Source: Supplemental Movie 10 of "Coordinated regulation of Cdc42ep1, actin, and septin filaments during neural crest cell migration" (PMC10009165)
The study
The authors reduce the septin subunit Septin7, the Cdc42-binding protein Cdc42ep1, or both in cranial neural crest cells of Xenopus laevis frog embryos, and test what this does to actin and to cell migration.

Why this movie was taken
It is one of four movies of actin in migrating cells (control, each single knockdown at 10 ng of morpholino, and a combined partial knockdown). This is the combined one: embryos received 5 ng Septin7 morpholino plus 5 ng Cdc42ep1 morpholino. Neural crest tissue was cut out and cultured on fibronectin-coated dishes. The single greyscale channel shows actin filaments, most likely by GFP-Utrophin, the live actin marker used elsewhere in the paper. Spinning disc confocal, one panel, one frame every 2 min, clock 0 to 60 min. Scale bar 20 µm.

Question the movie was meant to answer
When both proteins are partly reduced, what do actin stress fibres and cell protrusions look like over an hour, how are they oriented, and how does the cell move?

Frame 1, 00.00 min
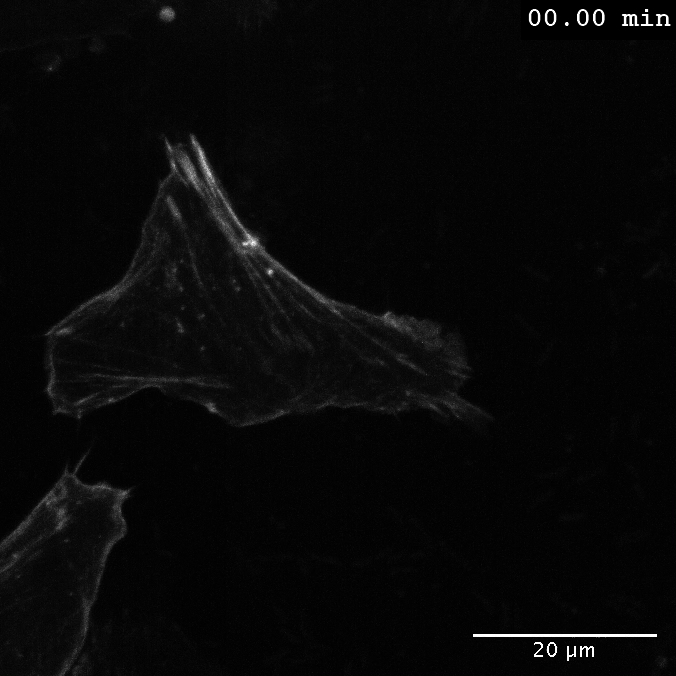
These are cranial neural crest cells, which leave the neural folds and crawl over fibronectin. Arp2/3-branched actin normally pushes out a lamellipodium at the front, integrin adhesions grip the matrix, and myosin II pulls on stress fibres anchored at those adhesions to draw the body and rear along. Septins are filament-forming GTPases that can bind and organise actin bundles. Cdc42ep1, a Borg-family effector, binds both active Cdc42 and septins, so it could link polarity signalling to that scaffold. Lowering each protein partially tests whether they act together: if so, stress-fibre order or protrusion could fail even though neither is strongly depleted.

At the start, the central cell is well spread, nearly 50 µm across, and still builds stress fibres, but they do not share one axis. The heaviest bundles converge on one tapered corner and follow the concave edge, some splaying into the cell body, while a separate set runs to the opposite, blunt corner. The inward-curved edges suggest contractile tension between a few anchored corners. A thin, ragged actin sheet with short spikes at the far end is probably a lamellipodium, though a single frame cannot show direction of travel. Scattered actin puncta are of uncertain identity. A neighbouring cell lies close by, extending a thin process toward this one.

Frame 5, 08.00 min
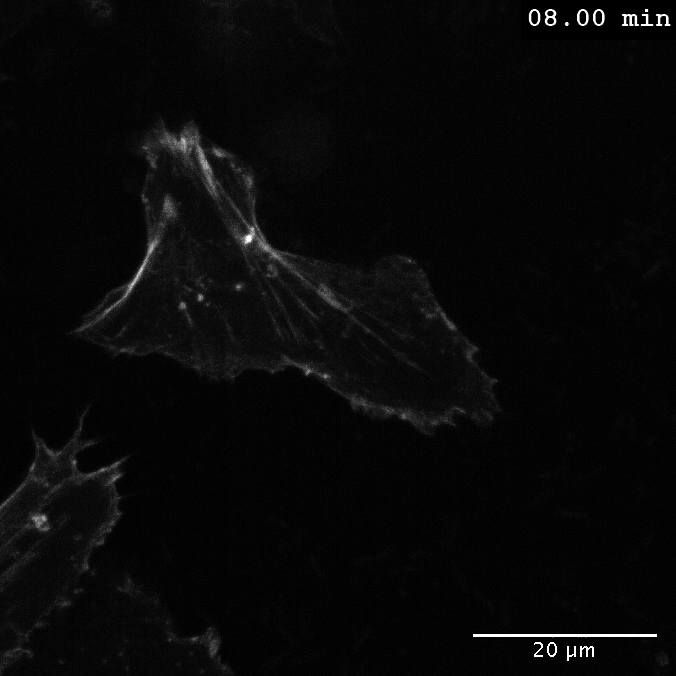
The cell is rebuilding its outline by protruding from two ends and releasing a third, so it still has no single front. At the tapered corner, actin sheets spread on both sides of the heavy bundles by 2 min and keep widening while the bundle tips hardly move, so this corner is not simply a trailing tail. Arp2/3-driven branching is the likely engine. The far end also broadens, raising a rounded lobe by 8 min.

The blunt corner, in contrast, is drawn in. Its separate fibre set ends up along the concave edge by 4–6 min, then is lost by 8 min as the lower anchor point pulls in several micrometres, leaving a ragged margin. Adhesion release under myosin tension would explain this, though neither is labelled. The adjoining side edge gathers into a brighter bundle, perhaps because it now carries more load, while the main fan persists. Partial depletion thus still permits fibre remodelling. The neighbour forks into several spikes without touching, and a third cell arrives.

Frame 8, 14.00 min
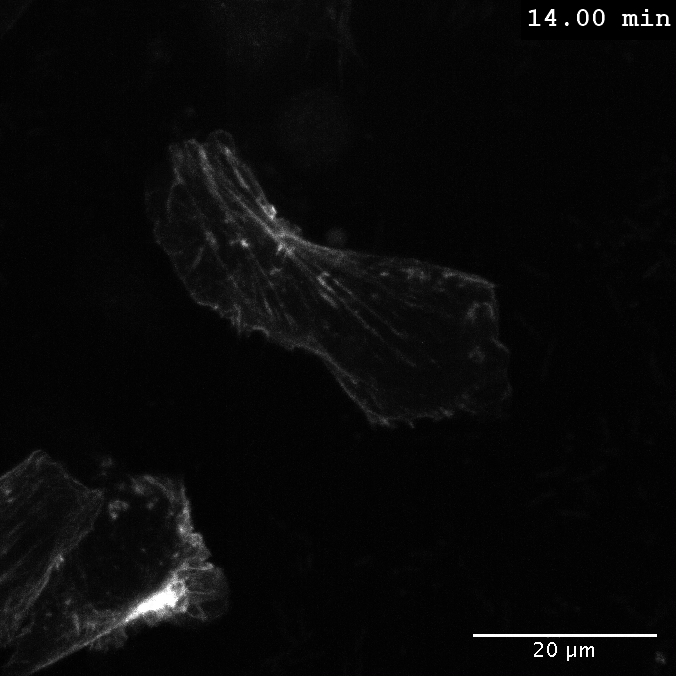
The central cell lets go of its third corner and becomes a two-ended cell with most stress fibres near one long axis. The blunt corner holds until 10 min, with its side bundle still bright. It then pulls in about 6–7 µm by 12 min as that bundle disappears, so bundle and anchor fail together, as expected if the bundle carried load. Myosin-driven adhesion release is the likely cause. A thin lobe appears beside the tapered end at 12 min, and the formerly concave flank bulges outward by 14 min. The main fan survives, narrowed at the waist. The far end widens more than it advances, so the cell has simplified its shape without choosing a front.

The neighbour's spikes lengthen at 10 min, then are gone by 14 min, as the third cell moves up against it. Between 12 and 14 min that third cell draws in its lower flank along a very bright actin bundle while ruffling at its outer edge. Contact-triggered contraction is possible, but cell thickening could also raise the signal.

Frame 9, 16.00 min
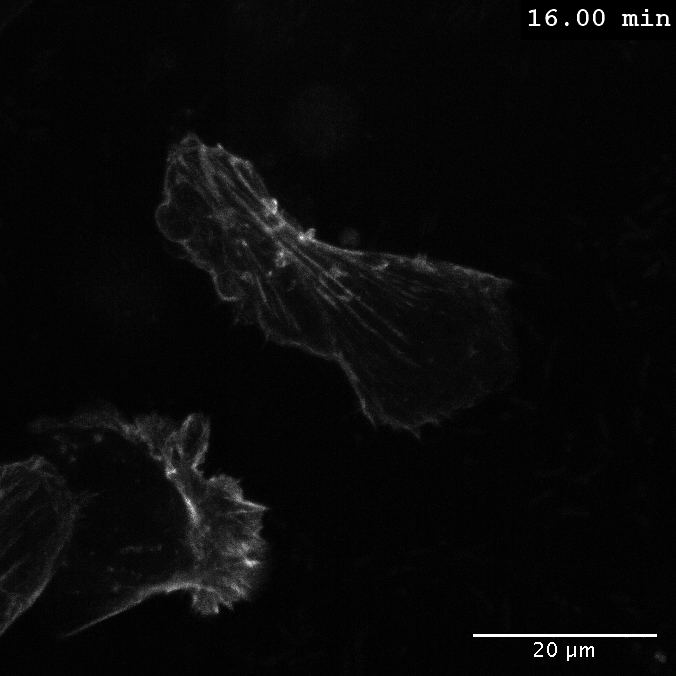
The third cell now polarises, pushing a broad lamellipodium away from its neighbour while drawing up its opposite side. In two minutes its outer ruffle becomes a spiked actin fan whose margin advances about 4–5 µm. An actin arc sits behind the fan, and a looped protrusion and thin sheets extend around the upper side. The intensely bright flank bundle dims and shifts into a tapering tail, so that signal was a transient gathering, from contraction or local thickening, not a lasting fibre. Arp2/3-driven branching probably spreads the fan, with bundled filaments as its spikes. The neighbour's facing corner rounds back about 3 µm; contact repulsion fits, but independent movement is possible.

The central cell begins to look asymmetric. The flank that bulged beside its tapered end draws in and forms rounded lobes, possibly ruffles or blebs, while the far end edges outward by 1–2 µm. Its main stress-fibre fan persists, so partial depletion has abolished neither aligned bundles nor rapid protrusion.

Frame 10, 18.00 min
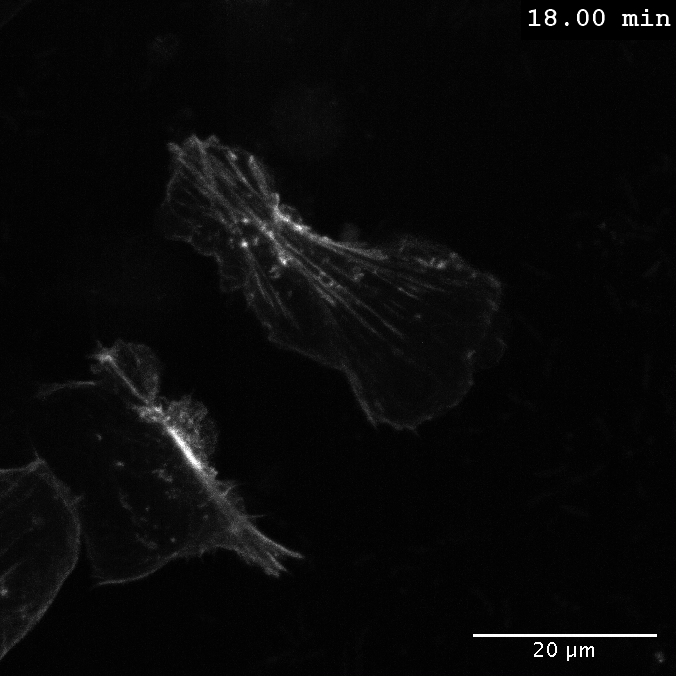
The third cell does not keep its broad front: it gathers its actin into a tense cable and redirects protrusion to the cable's two ends. Most of the fan collapses by about 4 µm, leaving a narrow forked process that reaches 4–5 µm farther out, while a new spiky corner with a thin sheet extends about 7 µm on the upper side. The arc behind the old fan straightens and brightens between these ends, as expected if myosin II tightens it between two adhesion sites, though neither is labelled. Small sheets still ruffle outside the cable, and the tail pulls in by about 7 µm. The polarity I described at 16 min was therefore brief.

The central cell also loses its slight asymmetry. Its far margin draws back by up to about 4 µm on one side, while a thin sheet fills part of the concave edge. The stress fibres still run through the waist and splay at both ends, so fibre alignment persists here without a stable front.

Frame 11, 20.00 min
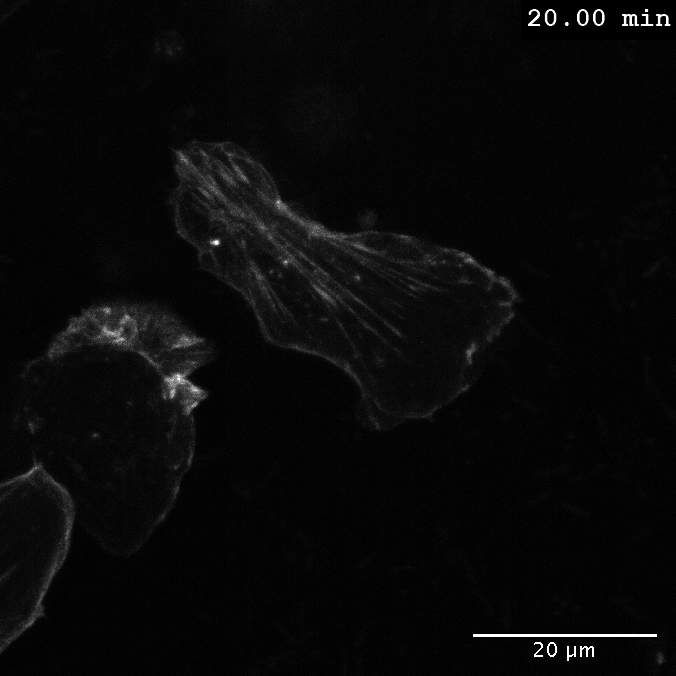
The third cell lets go of one end of its cable and builds a new front around the other. The forked process is gone and that side has been pulled in by roughly 15 µm, leaving a smooth, rounded margin. The bright cable has vanished with it, except for a dense knot of actin with a short spiky flap. This strengthens the idea that the cable was held under tension between anchors, and adhesion failure under myosin pull would release both quickly. Focus loss alone is unlikely, because the outline itself changed and the central cell's fibres remain sharp.

At the surviving end, a lamellipodium about 18 µm wide advances 4–6 µm, probably by Arp2/3 branching. Radial actin ribs and folded ruffles fill it, and an arc marks its base.

The central cell keeps its stress-fibre fan, although its waist bundle dims. Its flank lobes smooth out and one far corner edges outward by about 2 µm, too little to establish a front.

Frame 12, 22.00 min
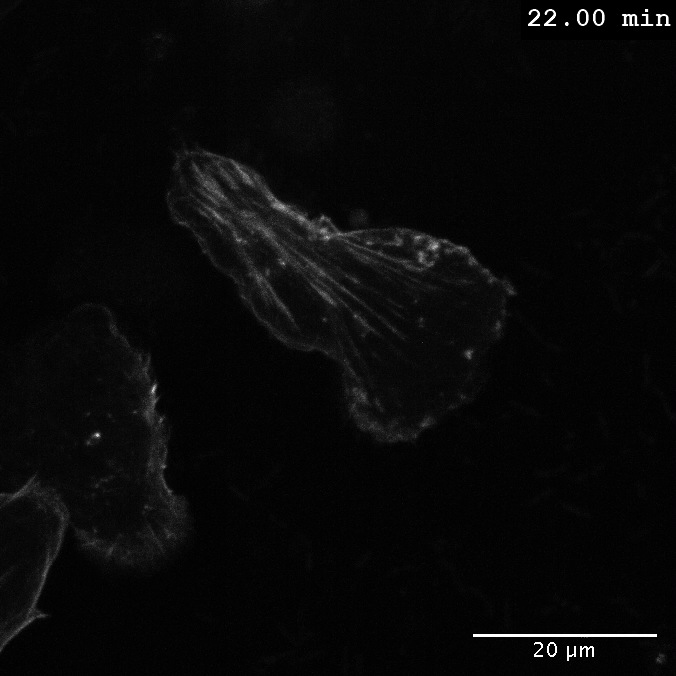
The third cell abandons its newest front and spreads from the opposite, formerly tapering end, so its polarity flips within two minutes. The ribbed lamellipodium and dense actin knot have disappeared, leaving a faint narrow lobe and a flank drawn in about 5–7 µm, with short spikes that may be retraction fibres. Meanwhile, the old tail opens into a rounded lamellipodium about 11 µm wide, with radial ribs, advancing up to roughly 3 µm on its outer side. Rac activity and Arp2/3 branching have probably shifted there, although neither is visible. The front I described at 20 min was therefore another short-lived one: this cell protrudes vigorously but does not hold a direction. Without the control, I cannot attribute that to the knockdown.

The central cell narrows at its tapered end by 1–2 µm, while one far corner spreads 2–3 µm with a ragged actin rim. Small ruffles also appear at its waist and far upper flank. Its aligned stress-fibre fan persists through these edge changes.

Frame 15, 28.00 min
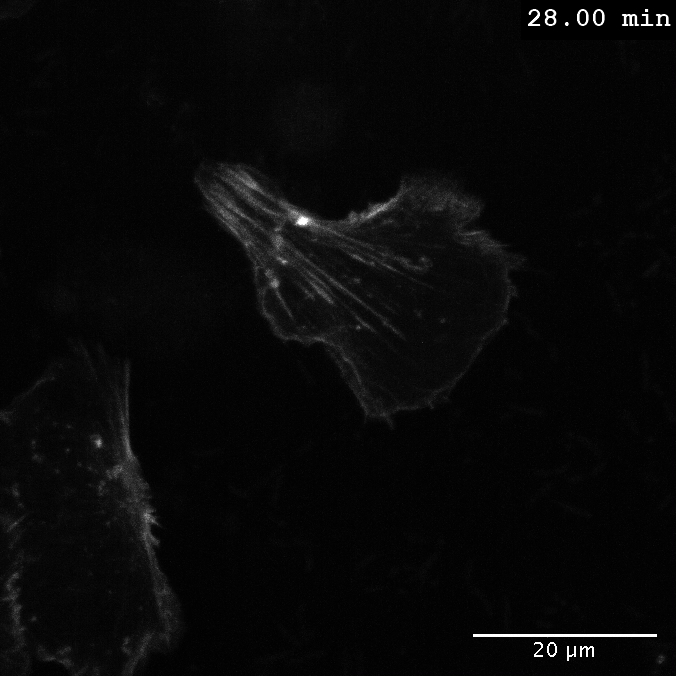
The central cell begins to act like a cell with a rear at its tapered end, though its front still wanders. The tapered end pulls in and narrows by roughly 3 µm while its stress fibres stay aligned, consistent with myosin II shortening this end. At the far end, the lower corner extends about 5 µm by 24 min, thins to a spiked tip by 26 min and retracts 7–8 µm by 28 min. The upper corner then spreads a lamellipodium about 5 µm outward, mostly after 26 min. Protrusion therefore moves between corners. A large, bright actin focus on the fibre fan lasts only one frame, while one at the concave edge persists; local contraction or actin-coated vesicles are possible.

The third cell protrudes from both ends. Its lower end spreads by 24 min, and its faint upper lobe becomes a ribbed fan by 26 min, so that front was not permanently abandoned. By 28 min the fan has collapsed back to straight bundles.

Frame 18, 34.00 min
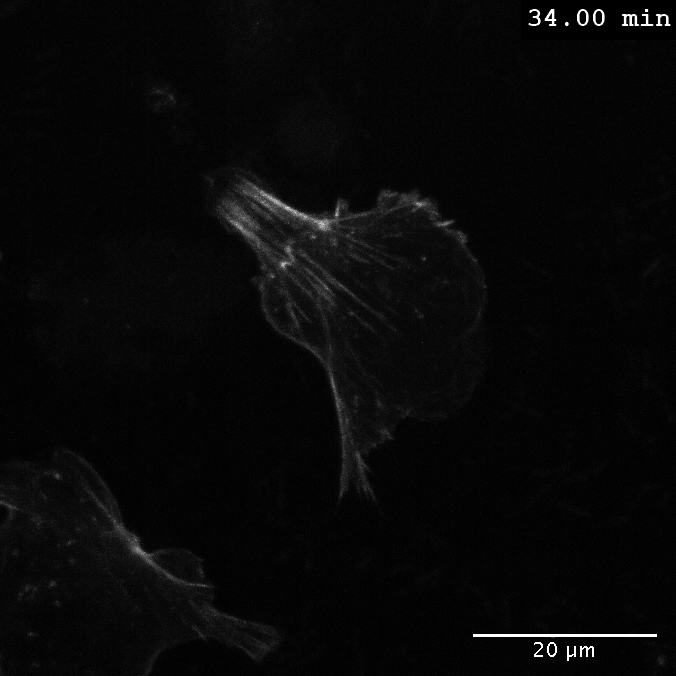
The central cell sends its strongest protrusion so far from its lower corner, well off the axis of its main stress fibres. That corner stays quiet until 30 min, then spreads an 8 µm-wide lobe about 6 µm outward by 32 min. By 34 min it has reached another 3 µm but narrowed to a forked, spiky process, bordered by a new actin bundle, probably tensed by myosin II between adhesions. The upper lamellipodium folds, briefly re-forms, then shrinks to ruffles, while the far edge draws back 3–4 µm there and a thin sheet bulges lower down. The tapered end pulls in by 1–2 µm, supporting a rear there, and its fibre fan persists. The actin focus on the concave edge becomes the corner of a bundle, favouring local contraction over a vesicle.

The third cell now keeps one direction for six minutes: its ribbed lower end extends about 11 µm as its upper end withdraws about 12 µm. So it can sustain polarity, though its fan also narrows by 34 min.

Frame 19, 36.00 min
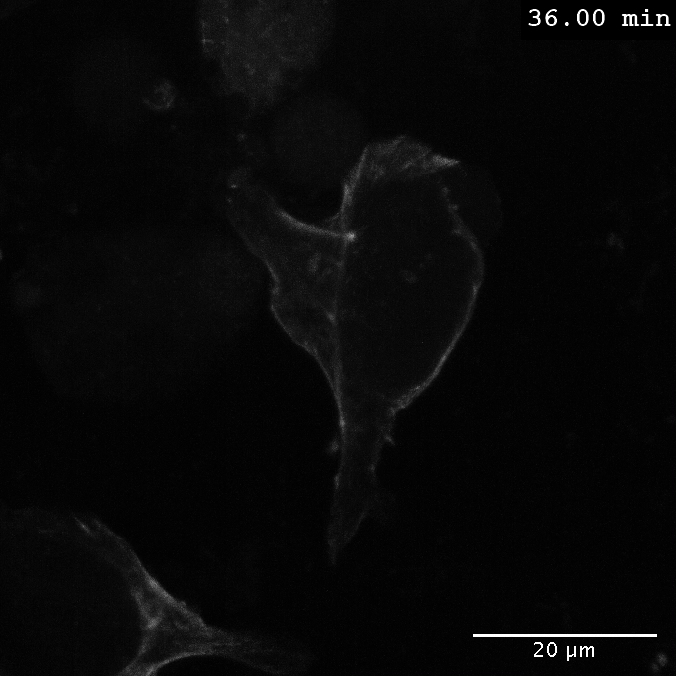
The central cell now pulls itself out along a new axis, from an upper lobe to the lower process, roughly crosswise to its old stress-fibre fan. The lower process reaches about 6 µm farther and fills in from a fork to a tapered sheet, so it was a lasting protrusion. The upper margin rises about 6 µm as a folded actin sheet, perhaps a ruffle lifted off the matrix. Beside it a smooth dome, up to about 5 µm deep, swells beyond the cortical actin. It has almost no actin rim, yet its inside is nearly as bright as the cell body, which suggests a cytosol-filled bleb pushed out by pressure. An actin ridge joins upper lobe and lower process through the bright focus on the concave edge, which may be contractile cortex or a membrane fold.

The fan seems to vanish, but the focal plane has moved off the dish: faint specks lying on the dish fade in the same frame, and both cells show hollow interiors rimmed by cortical actin. I therefore cannot read this as stress-fibre disassembly, nor the missing far-edge sheet as certain retraction. The tapered end shifts inward about 2 µm, consistent with a rear.

The third cell's lower end lengthens by about 3–4 µm and thins, apparently continuing its run.

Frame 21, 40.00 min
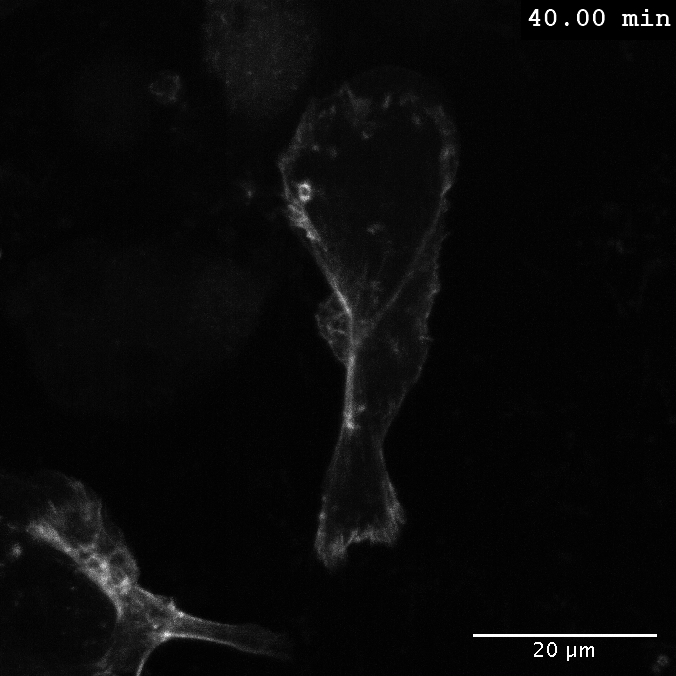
The central cell finally releases its tapered end and reorganises along the new axis. In two minutes that end snaps in by about 15 µm, collapsing to a crumpled flap and, by 40 min, a small sac of looped actin. The speed suggests myosin-driven recoil after adhesion failure. This supports my reading of it as a rear. Because the old fan's anchorage has gone, the fan has probably now been dismantled, although the focal plane still sits partly above the dish.

The rounded body shifts several micrometres toward the upper lobe, while the lower process broadens to a ribbed foot nearly 10 µm wide with little advance. Bright cables converge at the waist between them, probably carrying tension. An actin-poor dome bulges beside the upper fold at 38 min and caps the upper actin rim, about 3 µm deep, at 40 min, so blebbing probably continues at this end. A bright actin ring, roughly 1.5 µm wide, may coat an endocytic vesicle.

The third cell's lower run stalls, its tip slipping back slightly, as a ruffled sheet reopens about 4–5 µm outward on its upper side.

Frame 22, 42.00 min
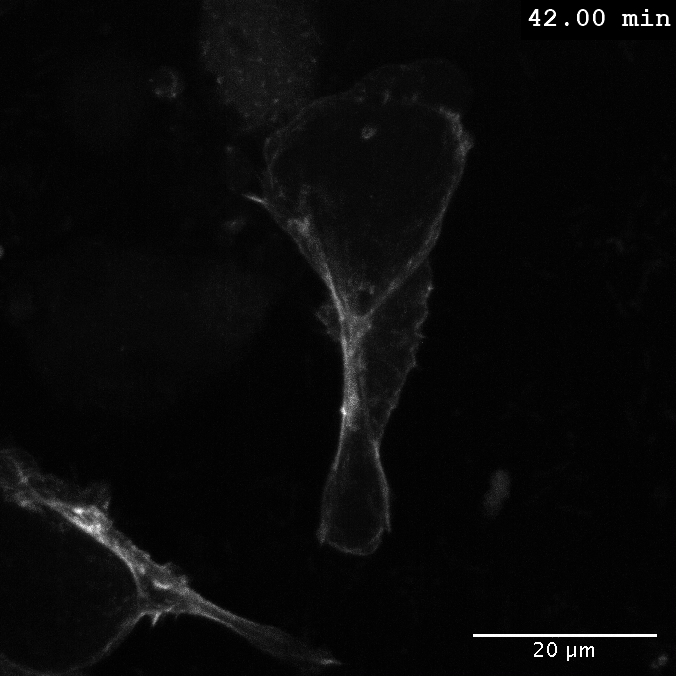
The central cell consolidates its new long axis but weakens its grip at the lower end. The ribbed foot loses its radial actin and narrows by about 2 µm to a smooth, slightly shorter end, so branched protrusion has probably stopped there. The waist cables brighten and merge into a longer bundle, consistent with tension or more actin packed into a thinner neck, while the old tapered end's sac shrinks further. The rounded body widens by about 2 µm on each side, perhaps as contraction squeezes cytoplasm upward. The actin-poor dome enlarges to about 12 µm across and 4–5 µm deep beyond an actin arc. Its interior is as bright as the cell body, which fits a cytosol-filled bleb better than a thin sheet. An actin ring now lies nearly 10 µm from the earlier one; I cannot tell whether it moved.

The third cell resumes its lower run after the pause, its tip advancing about 5–6 µm as the upper sheet collapses onto a dense bundle. Its opposite flank pulls in, leaving short spikes, probably retraction fibres.

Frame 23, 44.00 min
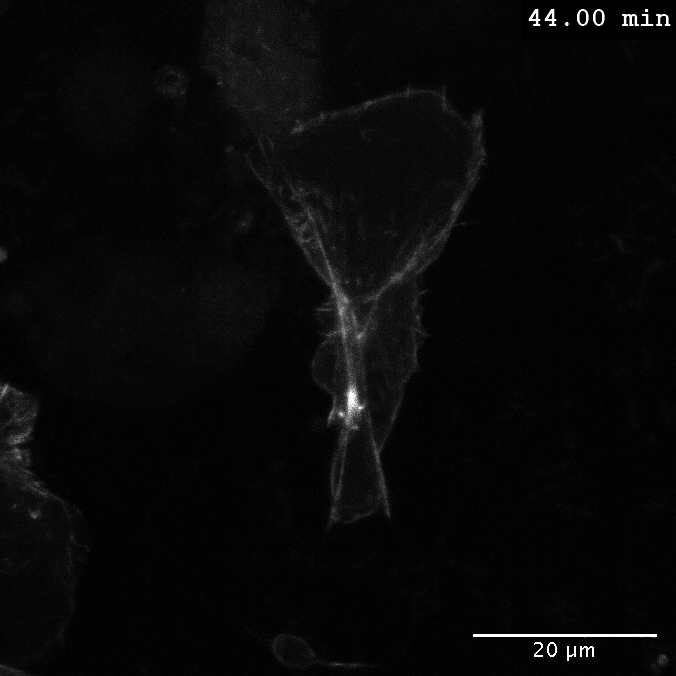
The third cell loses its lower process within two minutes and protrudes from the opposite end, so its resumed run was brief. The process and dense bundle disappear, leaving a dim rounded margin almost 30 µm behind the old tip, while a folded actin lobe spreads about 7 µm beyond the upper end. Adhesion failure and myosin-driven recoil are plausible. Near the old tip sits an actin-rimmed sac on a thread, perhaps a detached or unretracted remnant; no connection is visible.

The central cell tightens along its new axis. Its lower end draws in about 4 µm, becoming a straight edge between two sharp corners with taut side bundles. Actin concentrates into a 2–3 µm bright focus in the neck, probably where contraction packs bundles together. Fine fibres along both flanks now converge there, suggesting a new stress-fibre fan, although the focal plane has also settled back on the dish and some may have been present unseen. The upper dome is gone, and the cell's edge now follows roughly the line where the actin arc ran beneath it, with a few spikes. That fits a bleb that retracted, or one left above the lowered focal plane.

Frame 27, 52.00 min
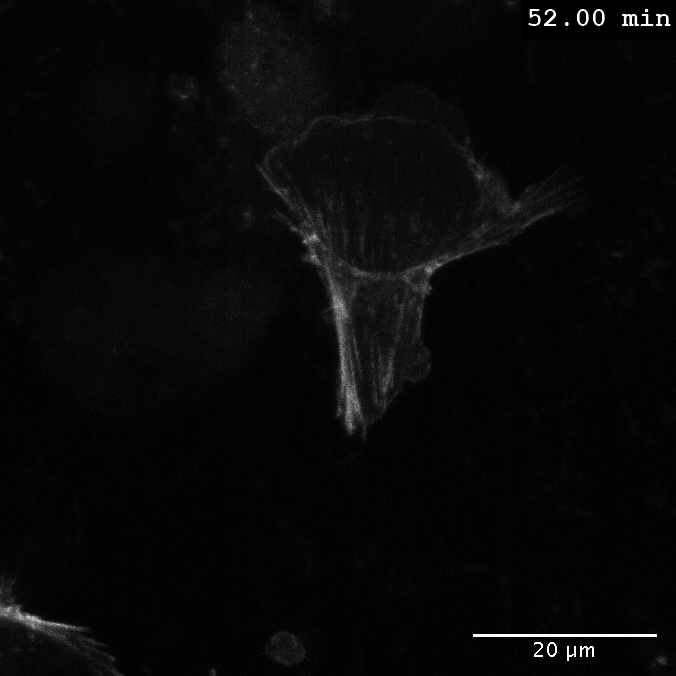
The central cell turns its lower process into a tail and rebuilds a stress-fibre fan along the new axis. The process still trails a spike at 46 min, then draws in about 9 µm by 48 min and largely holds. It stops at the former bright focus, which spreads into the end of a thick bundle. I now think that focus marked an anchor rather than just packed contraction. Parallel fibres multiply beside it, and a transverse arc separates tail from body, so partial depletion permits new fibre assembly and alignment.

Both flanks ruffle at 46 min, collapse by 48 min and spread again by 50 min. Only one continues, reaching roughly 11 µm out as a fibre-filled process by 52 min, far off the fan's axis. At the edge opposite the tail, smooth actin-poor domes 2–4 µm deep swell beyond the actin rim from 48 to 52 min. They are about as bright inside as the body and appear with the dish in focus, so they are probably blebs. The body barely advances.

The third cell reverses again: its upper end withdraws about 20 µm, mostly by 48 min, and a bright bundle ends in spikes along its margin. The sac stays put, rounded and threadless by 52 min, supporting a detached remnant.

